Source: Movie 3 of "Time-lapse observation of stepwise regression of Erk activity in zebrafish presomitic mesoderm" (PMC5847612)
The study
The authors express a FRET-based Erk biosensor in living zebrafish embryos to follow Erk activity, downstream of FGF signalling, in the presomitic mesoderm (PSM), the tissue that segments into somites. They compare control embryos with embryos lacking the segmentation clock genes her1 and her7.

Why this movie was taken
It is the control embryo, mounted laterally in agarose and filmed from about the 8-somite stage at 28.5 °C. The biosensor, carrying a nuclear localization signal, was delivered by mRNA injection and is present throughout the embryo. Both panels show the same embryo as FRET/CFP ratio, a readout of Erk activity: left, 8-color heat map; right, 3-color heat map (red high, white intermediate, blue low). Display is intensity-modulated. White arrowheads on the right mark what the authors judged to be the border of Erk activity in the PSM. Confocal z-stacks were taken every 5 min; the clock (h:min) runs 00:00 to 02:10. No scale bar in the frames shown.

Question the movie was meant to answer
How does the pattern of Erk activity in the PSM, including its border, behave over time in a living control embryo?

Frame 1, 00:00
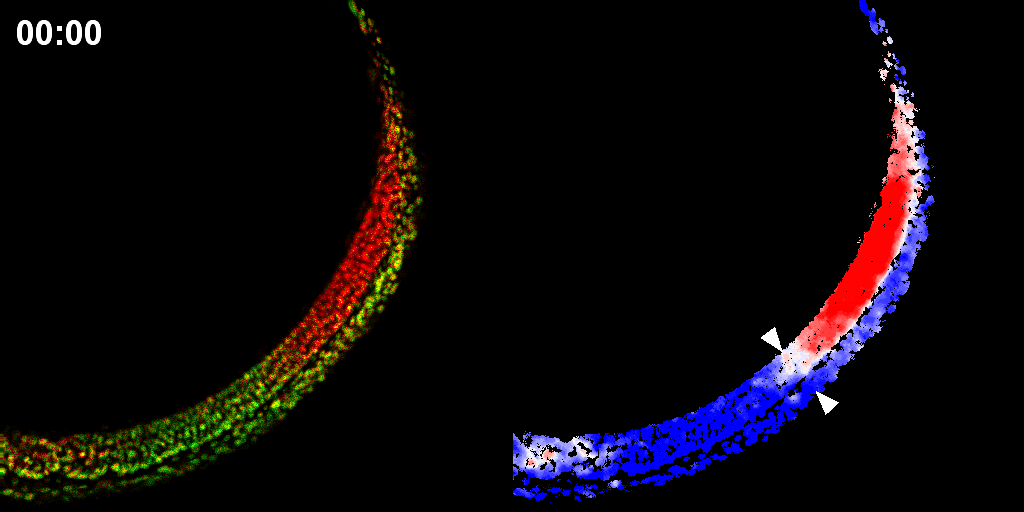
The presomitic mesoderm (PSM) is unsegmented tissue that lies against the yolk between the tailbud and the youngest somites. From other work, the tailbud and posterior PSM supply FGF, which activates Erk through Ras, Raf and Mek and keeps cells immature. As the axis extends, cells are left progressively farther from the source, their Erk activity falls, and they become competent to form a somite boundary when the Her1/Her7 clock, cycling roughly every 30 min at this temperature, permits it. The biosensor reports Erk activity in individual nuclei, so the movie can test whether the border retreats tailward smoothly or in steps in an embryo with an intact clock.

At this moment the PSM is already divided into two states. Posterior cells have high Erk activity, and anterior PSM cells have low activity, with the change spread over a short intermediate zone at the arrowheads. The posterior plateau may hide a gradient, because the color scale saturates there. Activity rises again farther anteriorly, probably in formed somites, where rounded blocks are faintly visible. The dorsal layer, probably neural tissue and skin, reads far lower than the active PSM beside it, so the strong response is tissue-specific, but it too is higher there than beside the low-Erk PSM, which fits other work showing Erk activity in the posterior neural tube over the PSM (PMC6337290). One frame cannot show whether the border is moving.

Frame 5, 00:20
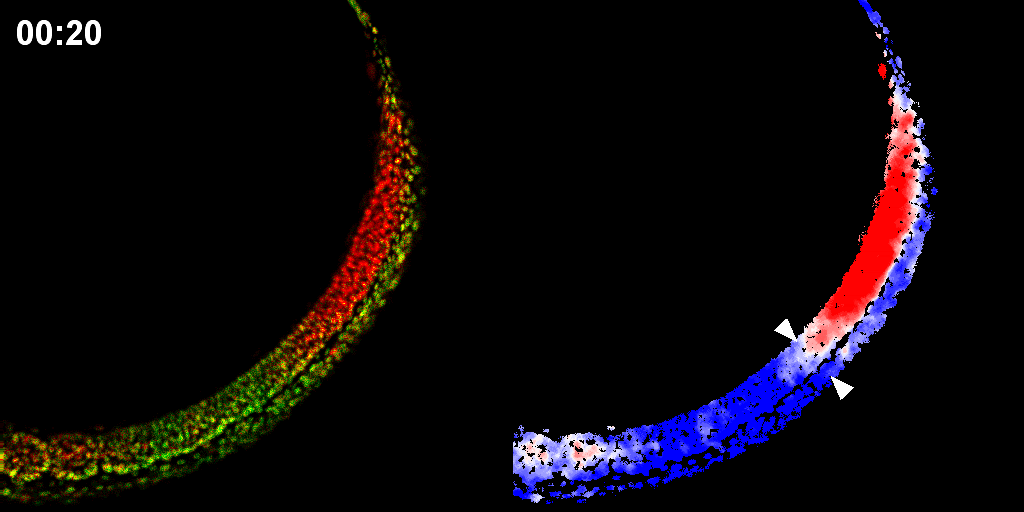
Cells at the anterior edge of the high-Erk domain are losing Erk activity, so the border retreats toward the tail. Nuclei just anterior to the present arrowheads were intermediate at the start and now read lower. The arrowheads have moved tailward by about a third of the length of a somite-like block, while the anterior blocks and the PSM nuclei drift slightly headward, so drift of the embryo cannot explain the retreat. Probably, tailward withdrawal of FGF signalling lets phosphatases and feedback inhibitors turn Erk off in these cells.

The retreat is uneven: little in the first 10 minutes, then a larger shift by 00:15. This hints at a step, but the arrowheads are the authors' judgement and the interval covers less than one clock cycle.

At the opposite end, activity has risen in posterior cells, so the strongest domain extends farther tailward as the anterior edge withdraws. Farther anteriorly, two rounded blocks with moderate activity are now more distinct, consistent with somite maturation.

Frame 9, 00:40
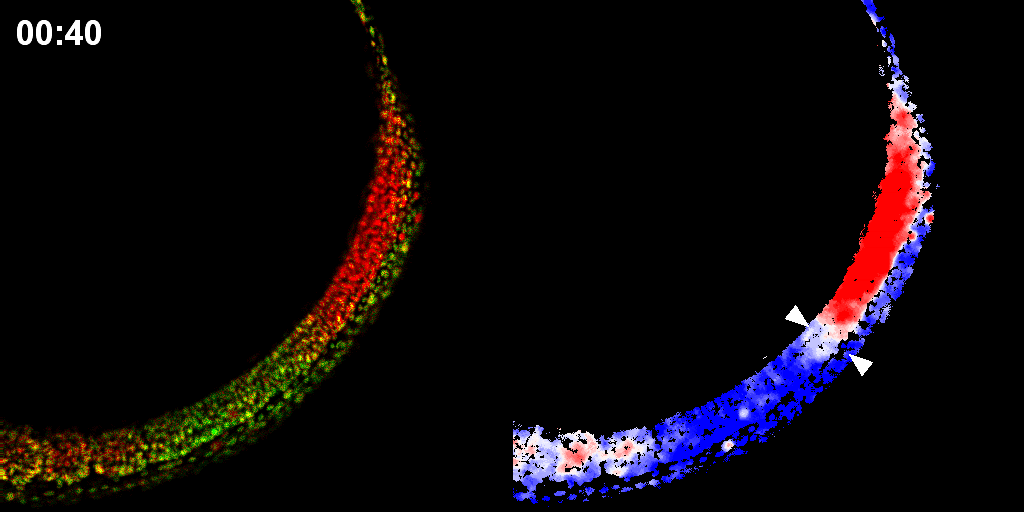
Erk activity drops in a group of cells almost together, so the border retreats in a step. Through 00:35 the arrowheads barely move, while the cells just posterior to them dim from fairly active to intermediate. By 00:40 much of that group reads low to intermediate, and the border has shifted tailward by about a third of a somite-like block in five minutes, although the anterior blocks drift slightly the other way. The saturated domain's edge hardly moves, so the transition beside it steepens. With the earlier shift near 00:15, the roughly 25-minute spacing is close to one clock cycle. Probably Her1/Her7-linked feedback makes neighbouring cells lose Erk together as FGF signal declines, but two steps cannot prove this.

Anteriorly, a third rounded block now has raised activity at its centre and a clearer edge, consistent with a newly formed somite. Toward the tailbud, cells keep the higher activity they gained earlier, with little further spread, so that rise was more than a brief fluctuation.

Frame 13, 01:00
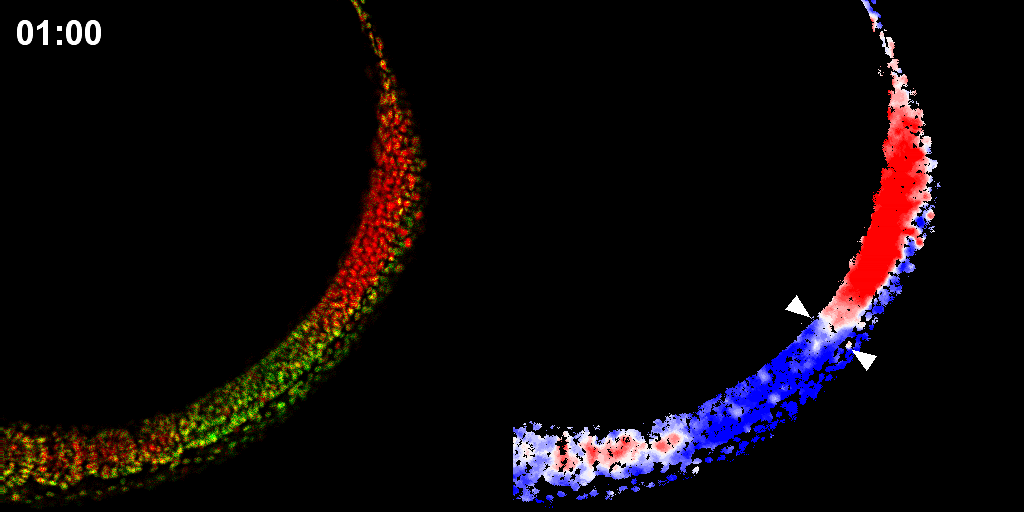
The border now pauses, while cells on both sides of it keep losing Erk activity. The arrowheads barely move from 00:45 to 01:00. Just anterior to them, cells left intermediate by the last step fall mostly to low. Just posterior, cells near saturation at 00:40 decline to moderately high, so the plateau's edge withdraws ahead of the border. This group is probably the next to cross the threshold, with declining FGF signal priming it and clock-linked feedback perhaps timing the drop. A pause after two shifts supports stepwise retreat, though smooth decay crossing a threshold unevenly remains possible.

At the anterior end of the low zone, a fourth block switches Erk on, faintly at first and clearly by 00:55 to 01:00, roughly 20 minutes after the third. Erk thus seems to be reactivated as somites form, narrowing the low zone from its anterior side.

Near the tailbud, high activity again spreads tailward, by about half a block length, mostly by 00:55. Some nuclei in the dorsal layer over the posterior PSM also rise to high Erk during these 20 minutes, possibly posterior neural cells responding to the same FGF source, unless superficial cells have moved into focus.

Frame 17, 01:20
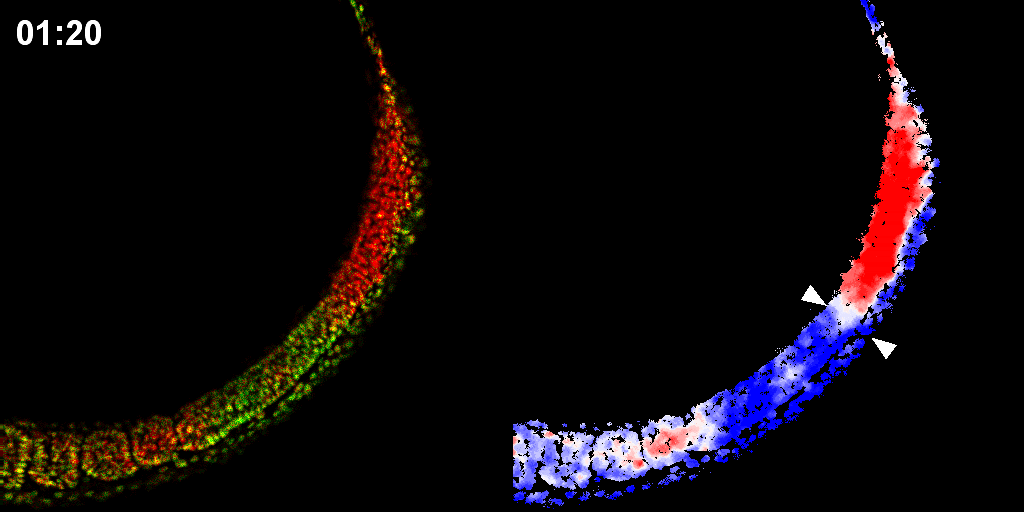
The border steps again and then slows. Most of its tailward shift comes in the first five minutes, as cells just behind its old position fall from moderately high Erk activity toward intermediate. By 01:20 these cells mostly read low. This is the group that was already declining at 01:00, so gradual FGF withdrawal probably primes cells and a clock-linked signal then times their drop. Shifts near 00:15, 00:40 and 01:05 are about 25 minutes apart, strengthening the case for periodic retreat, although slow creep continues between them. The anterior clefts drift slightly headward, so the shift is not a tailward drift of the embryo.

Within the low zone, roughly one and a half block lengths ahead of the border, a small patch of cells that had already shut Erk off returns to intermediate activity from about 01:05. Erk-off is therefore not fully locked in these cells, and the cause is unclear.

The fourth block strengthens, and cells just behind it begin to turn Erk on by 01:15. Older somites meanwhile dim, so reactivation looks transient, unless a focus change contributes.

The posterior high domain gains no further ground tailward.

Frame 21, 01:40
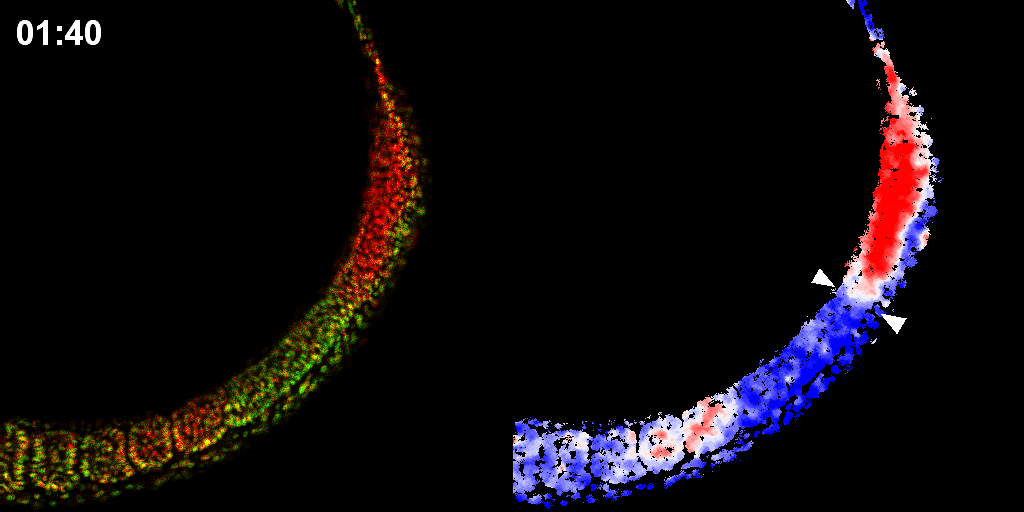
The border makes a fourth step, as neighbouring cells lose Erk together within about five minutes. By 01:25 the intermediate group at the old border reads mostly low, and the arrowheads then only creep tailward to 01:40. This step follows the last by about 20 minutes, close to the earlier 25-minute spacing given 5-minute sampling, so the case for periodic retreat strengthens. Behind the border, more cells drop from saturation to moderate activity, probably the next group being primed. The small reactivated patch in the low zone fades back toward low, so its return of Erk lasted only about 20 minutes.

The newest active block strengthens, and by 01:40 a cleft lies on each side of it, so Erk reactivation began before its posterior boundary was visible. The border lies about three block lengths farther tailward. In other work, mild FGF-receptor inhibition left the next three somites normal before later ones changed size (PMC6063364), so these cells are probably being positioned now for future segments.

The strongest domain keeps its tailward extent, so the posterior gain of the first hour has lasted and the high domain shortens only from its anterior side.

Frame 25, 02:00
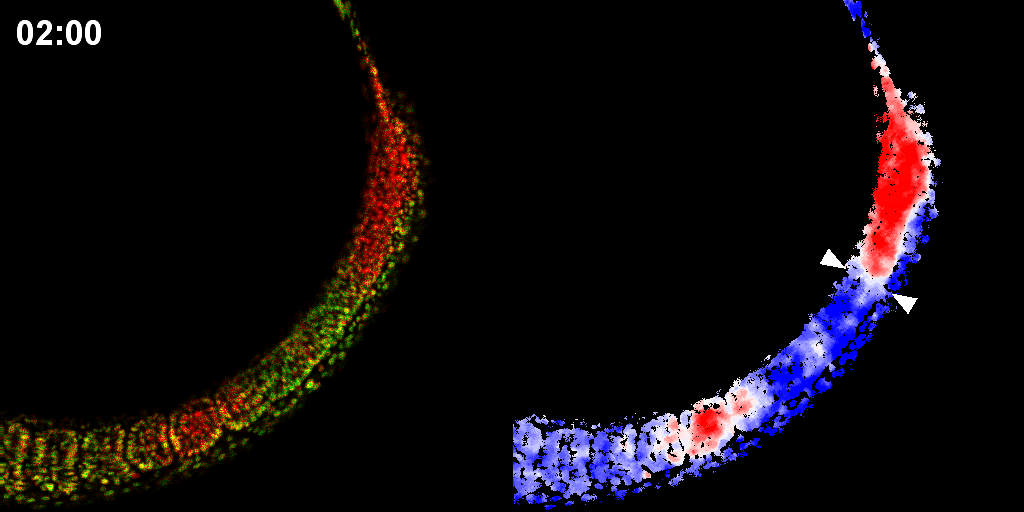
The border pauses and then takes a fifth step, as another group of PSM cells loses Erk activity together. From 01:40 to 01:50 the arrowheads hardly move, although the cells just behind them already sit at an intermediate level. By 01:55 most of that group falls to moderately low and the border shifts tailward, with a small further shift by 02:00. The anterior clefts stay nearly in place. This step comes about 30 minutes after the last, so the five average about 25 minutes, which fits clock-timed shut-off of cells already losing FGF signal but does not by itself show that the clock is the cause. By 02:00 the front of the plateau is dimming again, probably priming the next group.

The newest somite reaches its strongest Erk activity so far while the one ahead of it fades, supporting transient reactivation. A further block behind it becomes clearly active only by 02:00, about 35 minutes after its predecessor reached the same level, against 20 to 25 minutes for earlier blocks, so reactivation is not strictly regular.

A second patch of cells in the low zone, already off at 01:30, climbs back to intermediate activity by 01:50. Like the first, it lies between one and two block lengths ahead of the border; its role is unclear.

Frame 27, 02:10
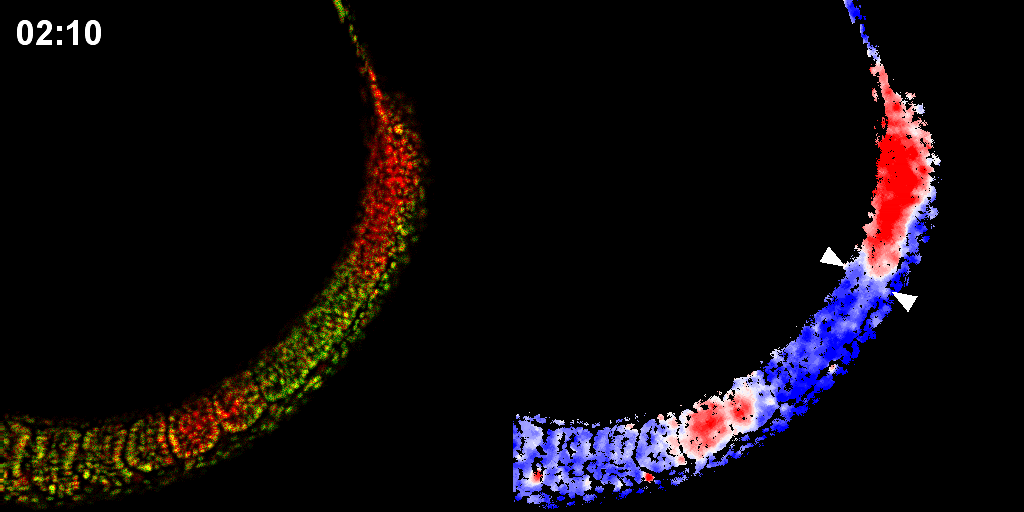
The border pauses again after its fifth step, while PSM cells behind it continue to lose Erk activity slowly. The arrowheads barely move over these ten minutes, yet the front of the plateau dims a little further. These cells are probably being primed for another drop; at the earlier spacing it would come around 02:20, after the movie ends. Retreat in this embryo therefore combines gradual decline with roughly 25-minute steps, matching the segmentation rhythm. Whether Her1/Her7 drives the steps needs the mutant comparison.

The patch of intermediate activity in the low zone largely fades. Its cells had already been low before they brightened, so this was a transient return of Erk and not delayed shut-off or a second stable domain.

Anteriorly, the newest active block strengthens and a cleft now marks its posterior edge. The somite ahead of it stays strongly active, its brightest core easing as activity spreads through the whole block, while the next older one declines further. Reactivation thus passes tailward from somite to somite, probably as a brief response during maturation, separate from the retreating border.

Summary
Posterior PSM cells keep Erk active, probably under tailbud FGF, and switch it off as they are left farther anteriorly. At 00:00 a high-Erk posterior domain met low-Erk anterior PSM across a short intermediate zone. The border then retreated tailward, with larger shifts near 00:15, 00:40, 01:05, 01:25 and 01:55, separated by pauses or slow creep. During pauses, cells behind the border declined gradually; at shifts, a group of them fell to low activity almost together. FGF withdrawal probably primes cells, and clock-linked input may time the drop. By 02:10 the border lay roughly two to two and a half somite lengths tailward of its start. The high domain gained ground near the tailbud in the first hour and kept it, but became about a quarter shorter from its anterior side. Meanwhile Erk came back on in successive forming somites: a third block by 00:40, a fourth by 01:00, the next by about 01:25 and another by 02:00. The older ones dimmed again, so their reactivation was transient; the last two were still active at the end. Twice, near 01:05–01:25 and 01:45–02:00, a patch of cells inside the low zone briefly regained intermediate Erk.

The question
The movie answers this partly. It shows clearly that the pattern persists while its border moves tailward (00:00, 00:40, 01:20, 01:40, 02:10). It supports stepwise retreat: five shifts about 20–30 minutes apart, near the expected segmentation rhythm, with pauses best seen at 00:45–01:00, 01:40–01:50 and 02:00–02:10. Read from the ratio and not the arrowheads, the low-to-intermediate edge also makes its larger jumps within about five minutes of these shifts, whereas the edge of the high plateau withdraws at other times and the overall retreat stays close to a steady line. The steps are therefore real but modest, and a gradual decline crossing a threshold unevenly remains possible. This is one embryo sampled every 5 minutes. In the study's clock-deficient movie the border also retreats with abrupt shifts, spaced less evenly at roughly 15–30 minutes, and a model of Erk in somite formation likewise produces irregular steps without a clock (PMC6361423). Stepping alone is thus no proof of Her1/Her7 control; the clock may mainly make the steps regular. More embryos and unsaturated ratio profiles are needed.

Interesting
First, Erk reactivates in forming somites, and in one block before its posterior cleft was visible (01:15–01:40). Other work in zebrafish describes the same sequence, on in the forming somite, held in the newest and falling in the next (PMC6337290). It could serve epithelialization or early muscle differentiation. I am fairly sure of the pulse, unsure of its role. Brief Mek inhibition after the border has passed, with boundary and muscle markers, would test it.

Second, the somite-forming front advances faster than the border, so the stretch between the newest cleft and the border falls from about four block lengths to three. Nuclei drift headward at about the same rate at both ends of this stretch, so tissue flow alone does not explain it. It could reflect PSM shrinkage, known from somewhat older embryos (PMC7612712), or less time spent with Erk off. Measuring each tracked cell's low-Erk interval would separate these.

Third, the border retreats about half the length of a formed somite per cycle. Because PSM nuclei drift headward meanwhile, it passes about 0.6 of a somite length of cells. In the study's tracked control embryo, cells marked at two successive border positions moved apart by roughly 15% before their somite formed, so spreading probably makes up part of the difference. I am unsure, because the edges are broad; tracking cells in this embryo would test it.

